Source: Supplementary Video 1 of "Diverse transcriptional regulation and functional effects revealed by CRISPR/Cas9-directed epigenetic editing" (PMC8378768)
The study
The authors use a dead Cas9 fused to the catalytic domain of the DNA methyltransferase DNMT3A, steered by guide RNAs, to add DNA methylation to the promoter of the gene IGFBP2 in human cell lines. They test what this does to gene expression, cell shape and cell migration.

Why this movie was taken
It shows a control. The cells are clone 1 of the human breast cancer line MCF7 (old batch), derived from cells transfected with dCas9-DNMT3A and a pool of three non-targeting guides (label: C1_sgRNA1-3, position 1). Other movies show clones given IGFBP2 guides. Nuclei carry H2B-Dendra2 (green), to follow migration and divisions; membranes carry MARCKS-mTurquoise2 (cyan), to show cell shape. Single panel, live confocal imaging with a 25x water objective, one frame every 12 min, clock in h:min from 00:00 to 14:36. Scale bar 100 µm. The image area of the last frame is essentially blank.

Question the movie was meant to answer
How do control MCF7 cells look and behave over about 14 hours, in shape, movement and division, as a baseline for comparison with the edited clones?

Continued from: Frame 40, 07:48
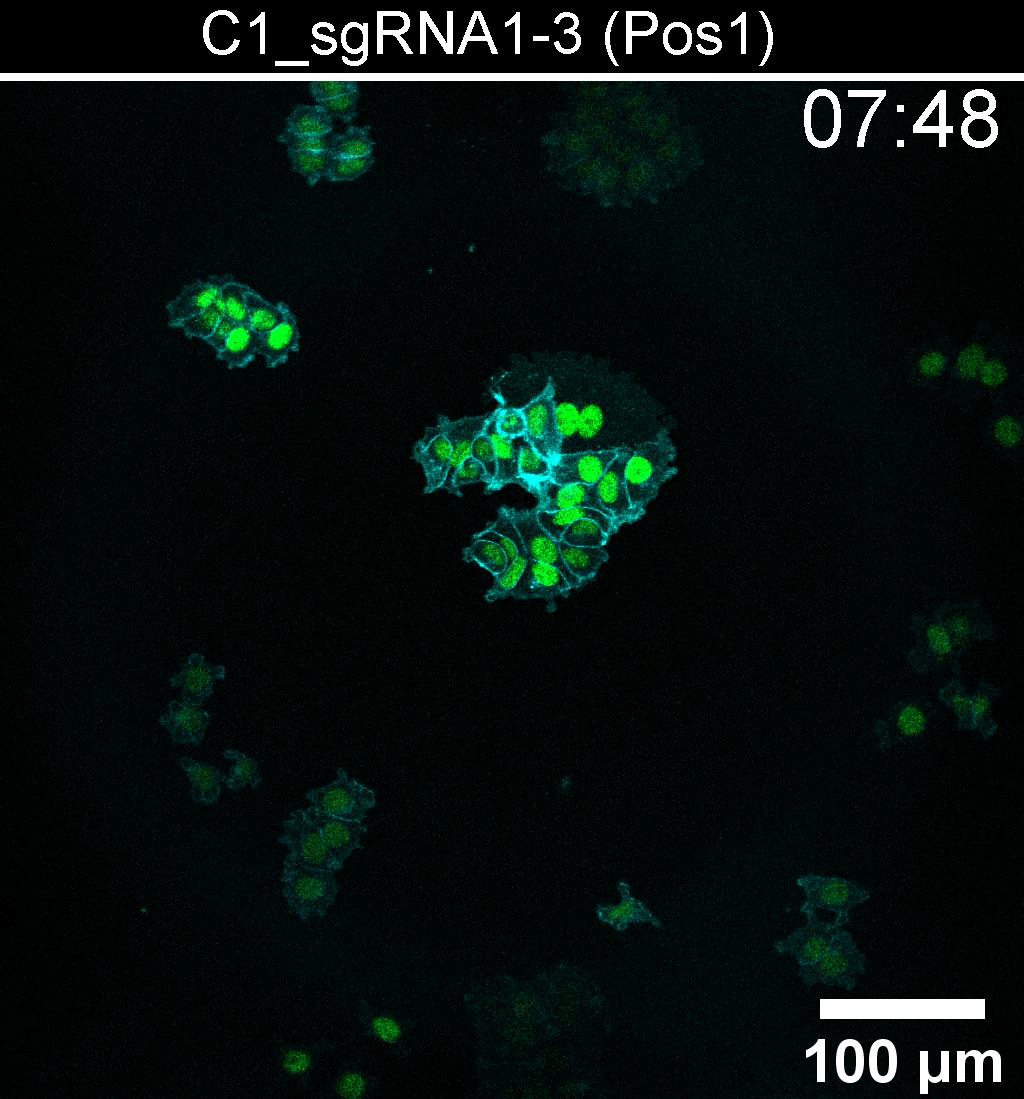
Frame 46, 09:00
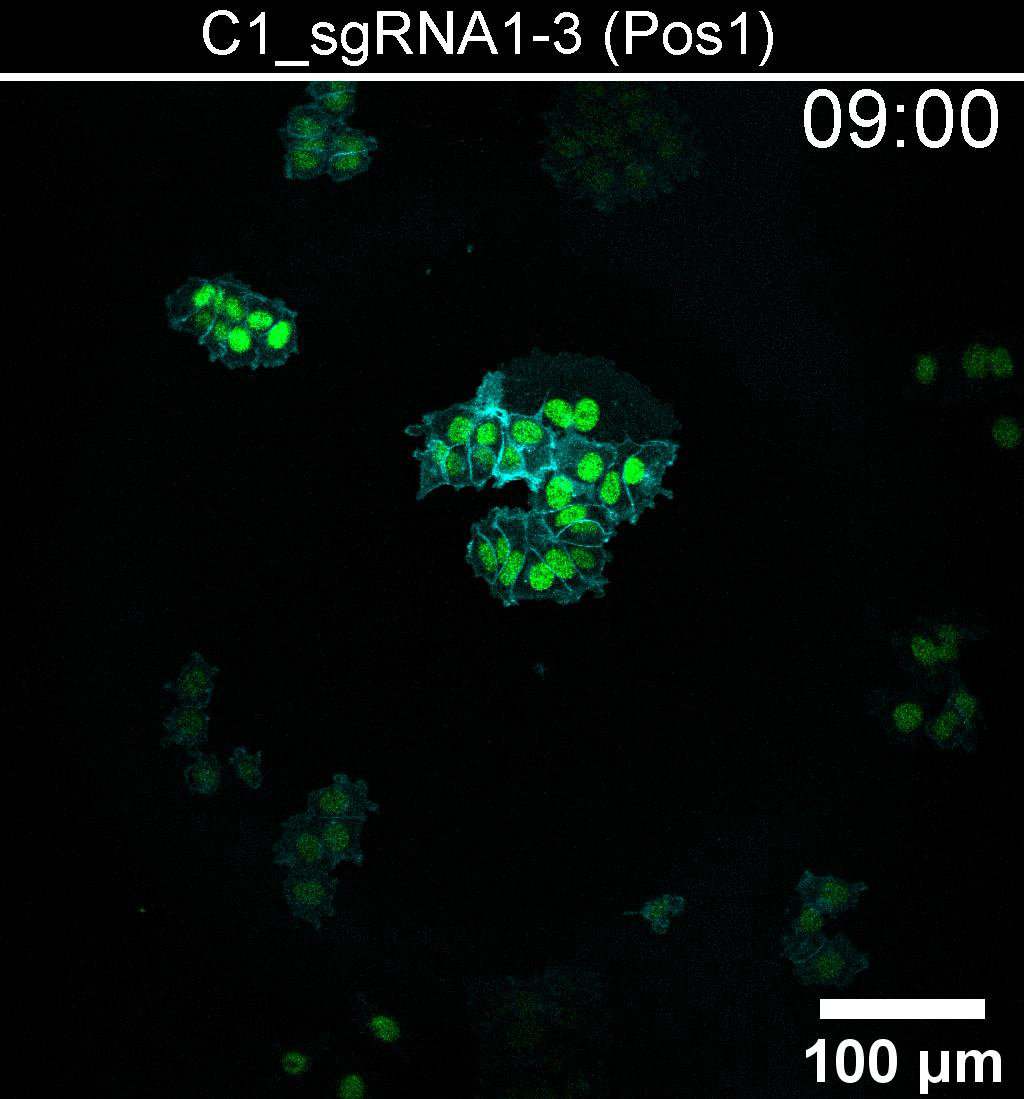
The upper part of the central island contracts and then re-extends over the cell that rounded up at its outer margin. Its MARCKS-rimmed ring shrinks and merges into a dense membrane patch by 08:12, and neither a metaphase plate nor paired daughters are in view. That does not argue against mitosis, because earlier mitotic cells in this island also dropped out of the focal plane. By 09:00 a fan-shaped protrusion spreads from that patch over the broad lamella, probably by actin-driven spreading of a neighbour or of the same cell. The two small cells that appeared near the cleft settle into the sheet with straight borders. The cleft stays open, and the paired nuclei remain side by side, still favouring one binucleate cell.

The migrating cell becomes compact as it reverses, its nucleus moving more than 30 µm back toward the lower-right cluster between 08:00 and 08:24. It then turns once more and ends about 20 µm nearer the cluster than at 07:48, trailing a thin tail. It remains motile, so persistence is its weak point. In that cluster, a nucleus now occupies the gap between the upper and lower cells, probably because a lower cell moved up, tightening the group.

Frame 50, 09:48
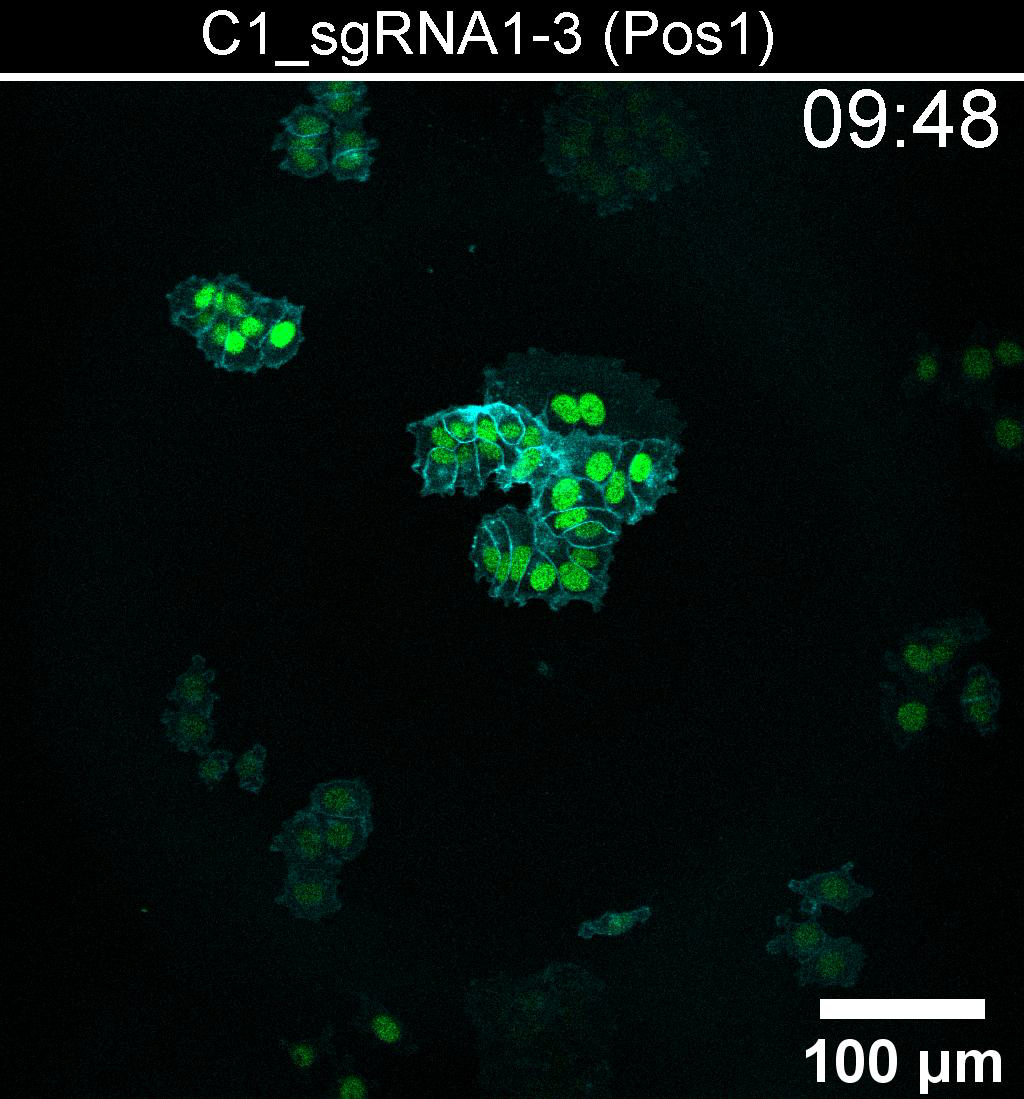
The upper part of the central island folds its protrusion back in, and the cell that rounded at 07:36 has probably divided there. The fan seen at 09:00 collapses to narrow spikes by 09:12, and a small nucleus appears beside the dense membrane patch. By 09:24 to 09:36 two small MARCKS-outlined cells stand out around the patch, one oval and one rounded, and by 09:48 they lie under a smooth, strongly labelled arc, probably a contractile edge or stacked membrane. The upper part now holds nine nuclei, against eight at 07:48 counting the rounded cell, which favours two daughters returning to the sheet. Chromosome segregation was never in view and a bright nucleus lies between the two, so refocusing or regrouping remains possible. The binucleate-like cell's lamella fills the space the fan left, while the cleft stays open.

The migrating cell re-elongates by 09:12, then its nucleus moves about 25 µm away from the cluster, reversing again. In that cluster, the middle cell rejoins its lower neighbour and the gap above reopens. Two small lower-left cells touch for about half an hour, then separate, supporting short-lived contacts.

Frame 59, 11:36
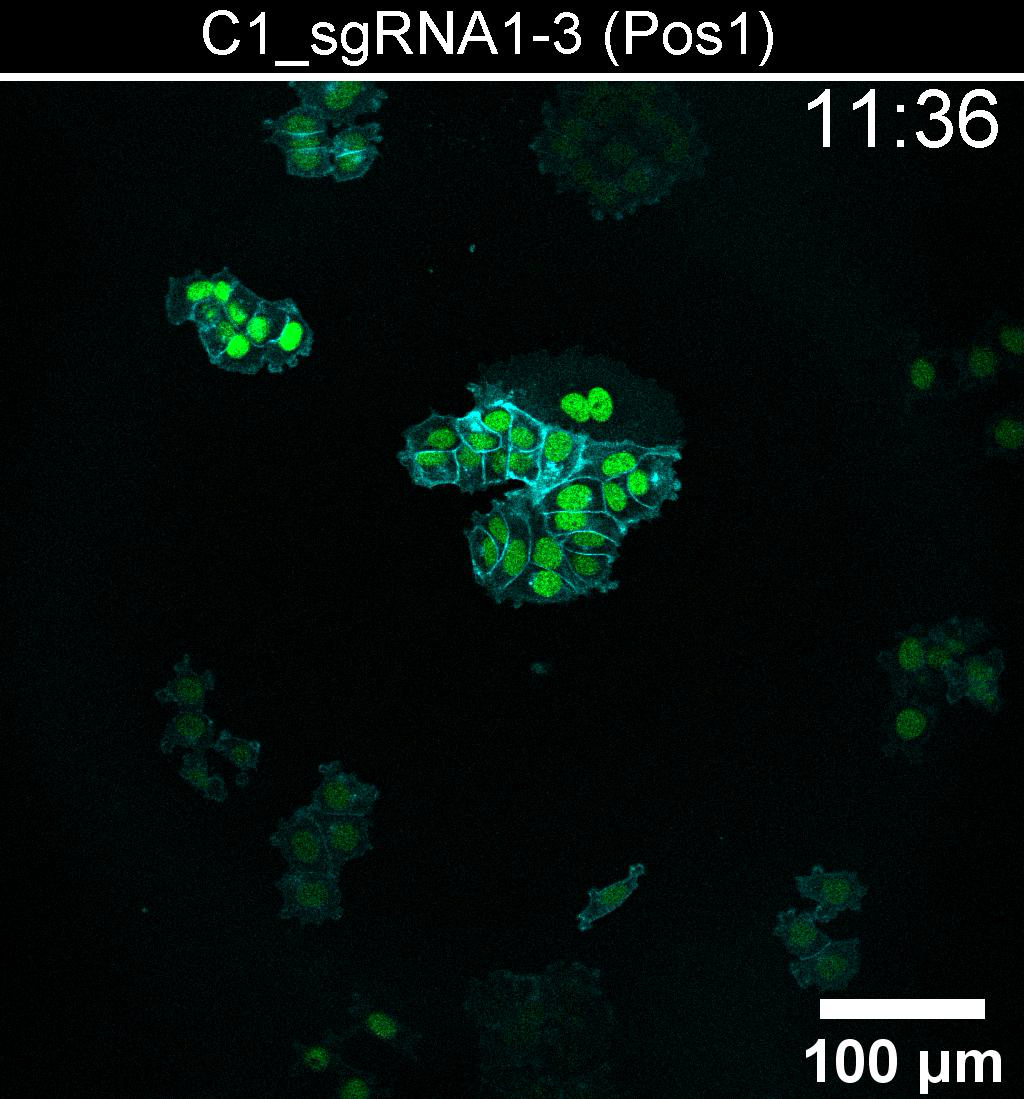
The upper part of the central island settles back into an ordered epithelial sheet after its long bout of remodelling and probable divisions. The arc along its outer margin breaks into a ruffling spike by 10:00, but beneath it the cells spread into a cobblestone with straight MARCKS-labelled borders. Its nine nuclei are smooth and interphase, and the small cells that appeared at the dense patch now fit into the sheet, as daughters would after respreading. The whole island holds about 23 nuclei, against 17 at the start, so it has grown by division. One cell with a large nucleus emerges from the dense membrane at the junction with the rest of the island, seemingly filling that neck. The cleft narrows toward its inner end but has not sealed; renewed adhesion and spreading are probable causes. The paired nuclei still move together.

In the smaller, strongly labelled island nearby, one cell rounds up by 11:36 and its H2B-Dendra2 gathers into compact clumps, probably entering mitosis.

The migrating cell collapses to a compact form by 10:24, then rebuilds a spindle by 11:12, shifting its nucleus only about 15 to 20 µm overall. This again looks like failing persistence.

At the right edge, the two-cell doublet closes on its neighbours and appears to touch them by 11:36, so loose cells still regain contact.

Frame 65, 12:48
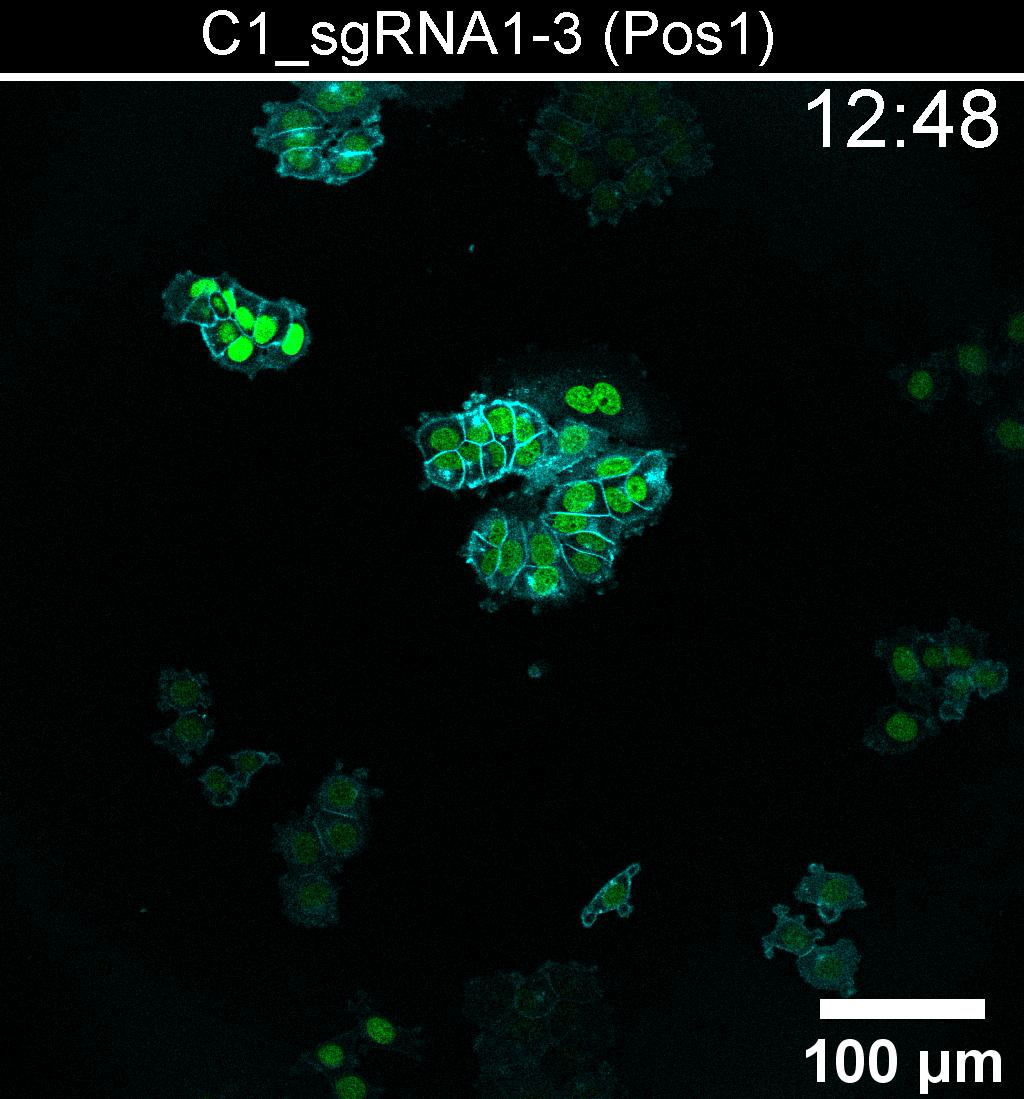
A cell in the smaller, strongly labelled island divides without breaking it apart. Its H2B-Dendra2 forms a narrow bar like a metaphase plate from 11:48 to 12:12, a compact disc at 12:24, then two separate masses at 12:36, and by 12:48 two cells share a new MARCKS-labelled border.

The upper part of the central island compacts into a tighter cobblestone, while the large-nucleus cell spreads across the neck and keeps it joined to the rest. The group's free edge draws inward and its borders become straighter, probably through stronger adhesion and junctional tension. By 12:48 the focal plane seems higher in the cells, which may exaggerate this compaction and dim the basal lamella. The dense membrane at the neck becomes more diffuse as that cell flattens, but the cleft stays open, so its earlier narrowing has not led to resealing. The paired nuclei remain together.

Contacts in smaller groups stay labile. Small gaps within the top cluster widen by 12:12 and are only partly bridged later; in the lower-right cluster, the middle cell pulls away from the upper one. The two small lower-left cells rejoin each other but separate from the pair above.

The migrating cell grows several blunt protrusions, yet its nucleus hardly moves, suggesting that competing fronts stall it.

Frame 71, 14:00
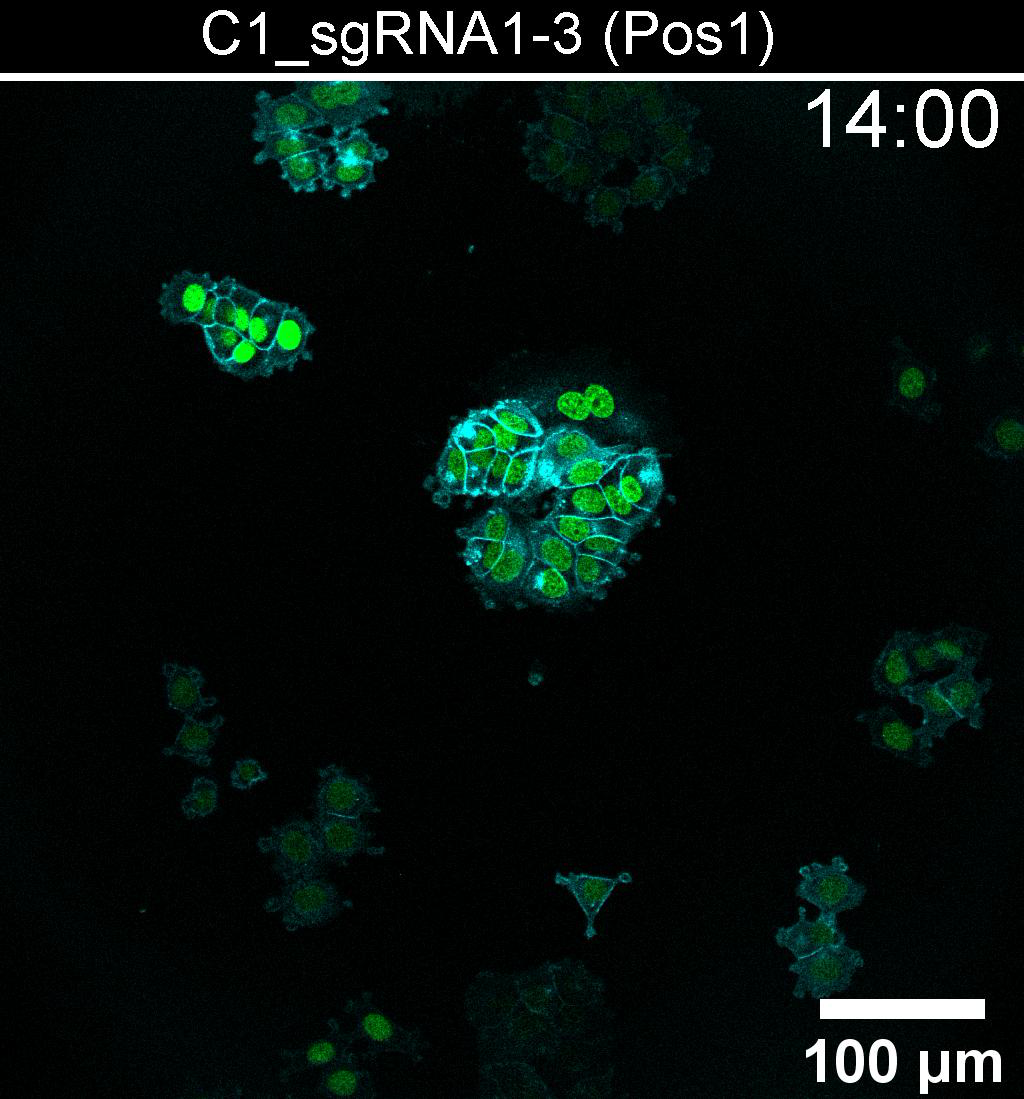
The central MCF7 island pulls itself into a more compact, rounded form, probably through junctional tension and contraction of its free margins. The upper part's outer end draws in toward the neck by about 13:24, and its cells crowd behind strongly MARCKS-labelled borders. Bright patches at its outer corner and beside the neck are probably folded or stacked membrane. The cleft narrows but does not fully seal, and the paired nuclei still move together.

The two daughters in the smaller island flatten and fit between their neighbours with straight borders, so this island too reabsorbs its new cells. In the right-hand cluster, the doublet flattens against its neighbours behind a straight shared border by 13:48 to 14:00. Its two cells had travelled together for hours before joining, so this is spreading after contact, not a new division.

Loose contacts still turn over: a gap partly frees a cell at the margin of the large, dim island at the top edge, the middle lower-right cell regains its upper neighbour, and the two small lower-left cells separate again. The migrating cell contracts by 13:24, then extends three thin arms by 14:00; its nucleus shifts only about 13 µm, consistent with competing fronts.

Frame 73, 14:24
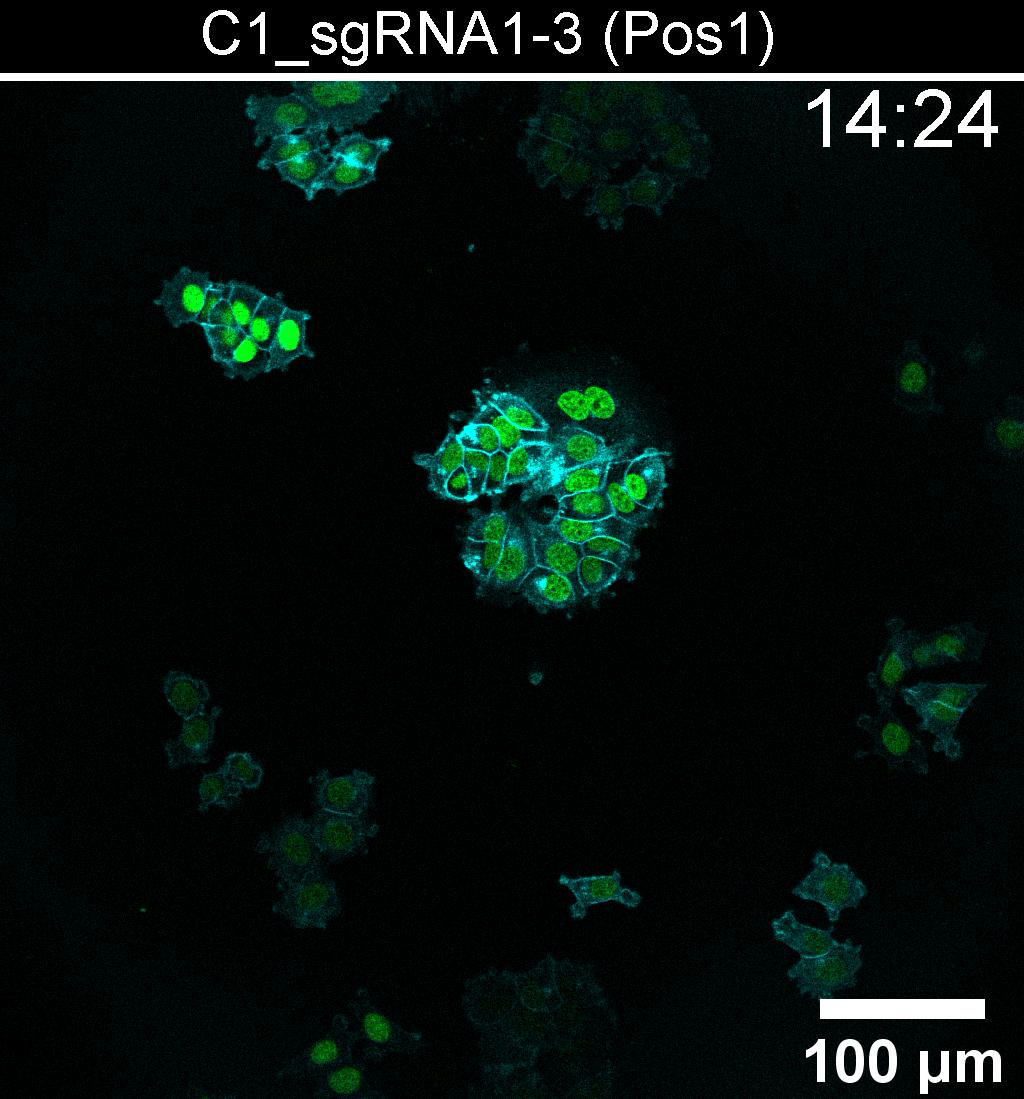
The central island's upper part relaxes from its compaction and spreads again, so the contraction I described at 14:00 was another swing rather than a settled state. Its outer corner pushes out a ruffled lobe by 14:24, while a small cell there stands out with a strongly MARCKS-labelled rim. Its H2B-Dendra2 is not clearly condensed, so crowding or a focal shift is as likely as mitotic rounding. The cleft persists and the paired nuclei stay together.

In the right-hand cluster, the doublet finishes pulling away from its upper neighbours as a gap already open at 14:00 runs the full width of the contact, yet its two cells keep their shared straight border. That long-lived junction may be stronger than their newer outer contacts, though uneven pulling would look the same. The middle lower-right cell loses its upper neighbour again, while the two small lower-left cells rejoin. The migrating cell swaps its three arms for blunt protrusions, its nucleus moving only about 5 µm.

Overall, this baseline combines cohesive but tearable islands, labile small-group contacts, weakly persistent migration and repeated divisions whose daughters rejoin the sheet.

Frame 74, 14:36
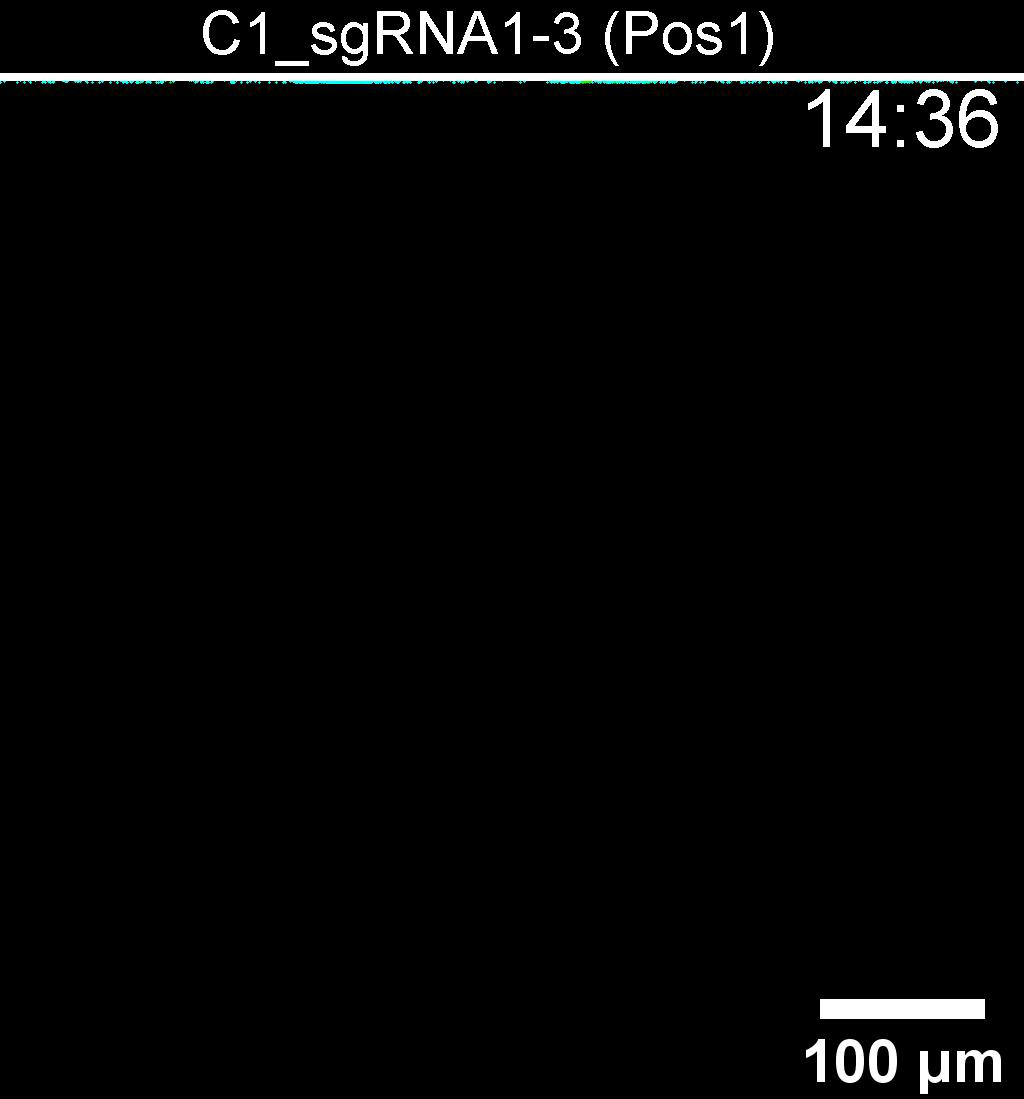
The cells' state at 14:36 is unknown, because the image area holds no data beyond a sliver at its top edge. H2B-Dendra2, MARCKS-mTurquoise2 and the background all vanish at once across every island and single cell, as expected if acquisition stopped partway through the frame. Death, detachment or reporter loss would not erase every cell this uniformly within 12 minutes. The biological record therefore ends at 14:24, with the central island still joined at its neck, its cleft open, about 23 nuclei in place and the paired nuclei together.

The control baseline stands as I summarised it then, with limits: five divisions are supported by both chromatin and shape, three more mainly by shape or nuclear number, and cells leaving focus could hide others. Whether IGFBP2-targeted clones differ needs their own movies.

